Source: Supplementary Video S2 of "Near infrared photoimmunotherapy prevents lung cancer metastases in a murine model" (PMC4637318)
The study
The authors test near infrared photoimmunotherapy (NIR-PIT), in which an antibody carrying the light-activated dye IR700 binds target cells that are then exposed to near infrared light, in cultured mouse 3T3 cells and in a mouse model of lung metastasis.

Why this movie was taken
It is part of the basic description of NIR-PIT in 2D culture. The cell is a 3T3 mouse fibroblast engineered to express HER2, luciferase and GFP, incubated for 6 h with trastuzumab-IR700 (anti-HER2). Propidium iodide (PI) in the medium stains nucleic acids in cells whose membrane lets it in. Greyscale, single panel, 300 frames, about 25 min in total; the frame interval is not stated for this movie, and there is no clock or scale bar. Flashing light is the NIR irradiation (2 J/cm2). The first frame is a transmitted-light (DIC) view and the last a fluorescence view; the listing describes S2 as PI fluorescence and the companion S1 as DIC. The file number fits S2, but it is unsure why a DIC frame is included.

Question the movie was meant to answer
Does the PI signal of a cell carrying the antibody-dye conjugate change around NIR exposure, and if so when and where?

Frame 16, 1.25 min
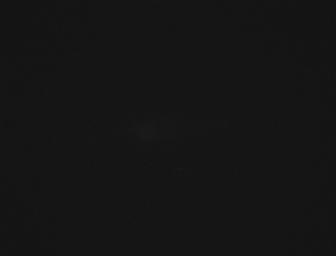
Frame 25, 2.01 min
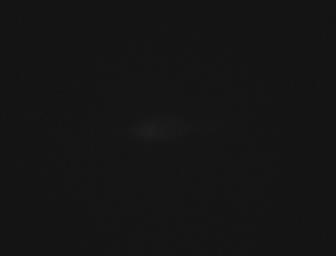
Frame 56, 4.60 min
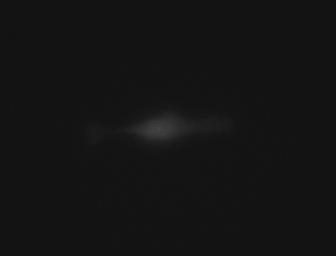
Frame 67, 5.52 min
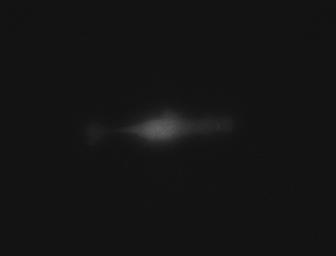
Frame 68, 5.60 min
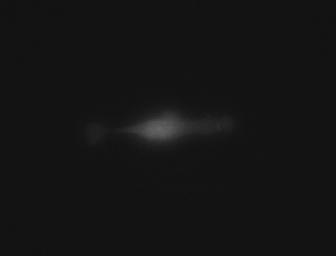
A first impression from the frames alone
PI entry grows almost exponentially for six minutes after a flash of about ten seconds, as if the leak amplifies itself. Seen: the signal above background rises about fivefold from 2.01 to 4.60 min, about 70% from 4.60 to 5.52, about 60% from 5.60 to 6.52 and about 40% from 6.52 to 7.19. These rates all imply a doubling time of roughly 65-85 s. Established: a fixed set of small pores with abundant nucleic-acid binding sites and constant outside dye should give a roughly linear rise. Inference: total pore area probably keeps growing in the dark. Swelling tension could widen lesions, or lipid oxidation or conjugate aggregation could spread. This also weakens the apparent half-minute lag, because an exponential leak starting at the flash could stay hidden below the camera floor. Alternatives are nonlinear camera or video gamma, PI moving to brighter binding sites, or excitation light adding damage.

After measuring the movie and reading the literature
Dye entry keeps speeding up after light flash
In one antibody-coated cell filmed with a dye that marks leaky membranes, the dye entered faster and faster for about six minutes after a roughly ten-second near-infrared flash, although the rise was not a true exponential and its cause was not tested.

First, what could not be tested: no movie varies the imaging light, omits the antibody or omits the flash, and only compressed 8-bit video is available. Cause is therefore inference.

When a cell coated with antibody-IR700 is lit, its membrane starts to leak. If the flash made all the holes at once, an outside dye should enter at a steady rate. In the one cell filmed it does not. The flash fills only frames 4-5. From then to frame 87, without saturation, uptake rate climbs about 12-fold in nucleus and whole-cell box between 2 and 7 minutes. The processes, which hold no nucleus, accelerate too.

The first reader's 'exponential' is too strong. The doubling time lengthens in all five regions, from 56 to 82 s in the nucleus, even with shifted baselines. The exact law is open: an exponential starting from zero at the flash often beats a power law, and decelerating curves beat both.

The spheroid PI movie repeats the shape. Of 35 well-separated rim spots, 32 speed up early and 33 show a falling log rate; the same test finds slowing late on. Five spots are best fitted by a line, and the whole spheroid is only mildly superlinear.

Models with fixed permeability give an exponent of 1.0 to 1.3; the cell gives 2.7-3.35. With plentiful binding sites, quadratic or exponential growth of permeability covers this; with saturable sites none of my models keeps the late exponent. I infer, at about 0.55, that the leak widened after the flash. Self-amplification is untested. Swelling is a candidate: another cell loses contrast and blebs over the same minutes, but the body of the PI cell shows no change in width. Damage from imaging light is the main rival. Gamma is disfavoured by noise, not excluded.

The source paper shows PI only before and after or at end points. The same group later reported water-only permeability first, larger dyes after rupture, and swelling after light-off (PMC5354669); a PDT model assumes defects form only during light (PMC10288265). What remains new is the smooth accelerating PI uptake curve. Raw linear data at several imaging intervals would decide.

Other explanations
1) Repeated PI-excitation light keeps adding damage (~0.25). For: imaging runs throughout; PI filters and exposure are not given. Against: S1 deteriorates over the same minutes without visible fluorescence imaging, but its transmitted lamp could also excite IR700; late S4 spots slow under the same imaging, which target saturation also explains. Under this rival permeability still rises, but not in the dark. 2) Brightness, not entry: dim sites first, or dye moving to brighter sites (~0.12). Against: the anucleate processes accelerate as much and dim-sink models reach 1.0-1.3; quantum-yield change was not measured. 3) Video gamma or display nonlinearity (~0.05): noise scaling argues against, compression weakens the test. 4) Background drift: falls 21.8 to 18.9, subtracted; matters before ~3 min only. 5) Saturation: excluded before frame 92. 6) A single sudden rupture: not seen as a step in the nuclear trace before frame 87.

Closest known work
Nearest: PMC5354669 (opened), same group, 3T3-HER2/Tra-IR700 among others: early NIR-PIT permeability limited to water, larger dyes cross after rupture, swelling continues after light-off. Same: delayed, progressive damage. Left as new: the smooth, accelerating shape of PI uptake before any visible step. PMC5732807 (opened): 3T3/Her swelling and rupture by phase microscopy; no PI kinetics in passages read. PMC10288265 (opened): PDT in MDCK cells; its model assumes defects form only during illumination; other sensitiser. PMC2939899 (opened): PI entry 3-4 min after illumination with chlorin e6 derivatives; no rate law in passages read. PMC13628624 (opened): sigmoidal single-cell PI entry in bacteria under continued illumination. PMC11603768 (opened): oxidation-driven vesicle leak. PMC13184561 (opened): NIR-PIT death times, no PI rate.

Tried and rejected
Straight line with lag, quadratic with lag, pure exponential. Gompertz and logistic fit best but are descriptive, with plateaus outside the data. First body box was misplaced, redone. Gamma checked by noise. Constant-permeability models rejected as sole cause. My earlier claim that no growth model gives the late exponent held only for saturable binding; with plentiful sites quadratic and exponential growth do. Profile width in the PI movie was flat, so it shows no swelling of this cell's body, a result against direct swelling evidence here. S4 spots re-picked with wider spacing to reduce double counting.

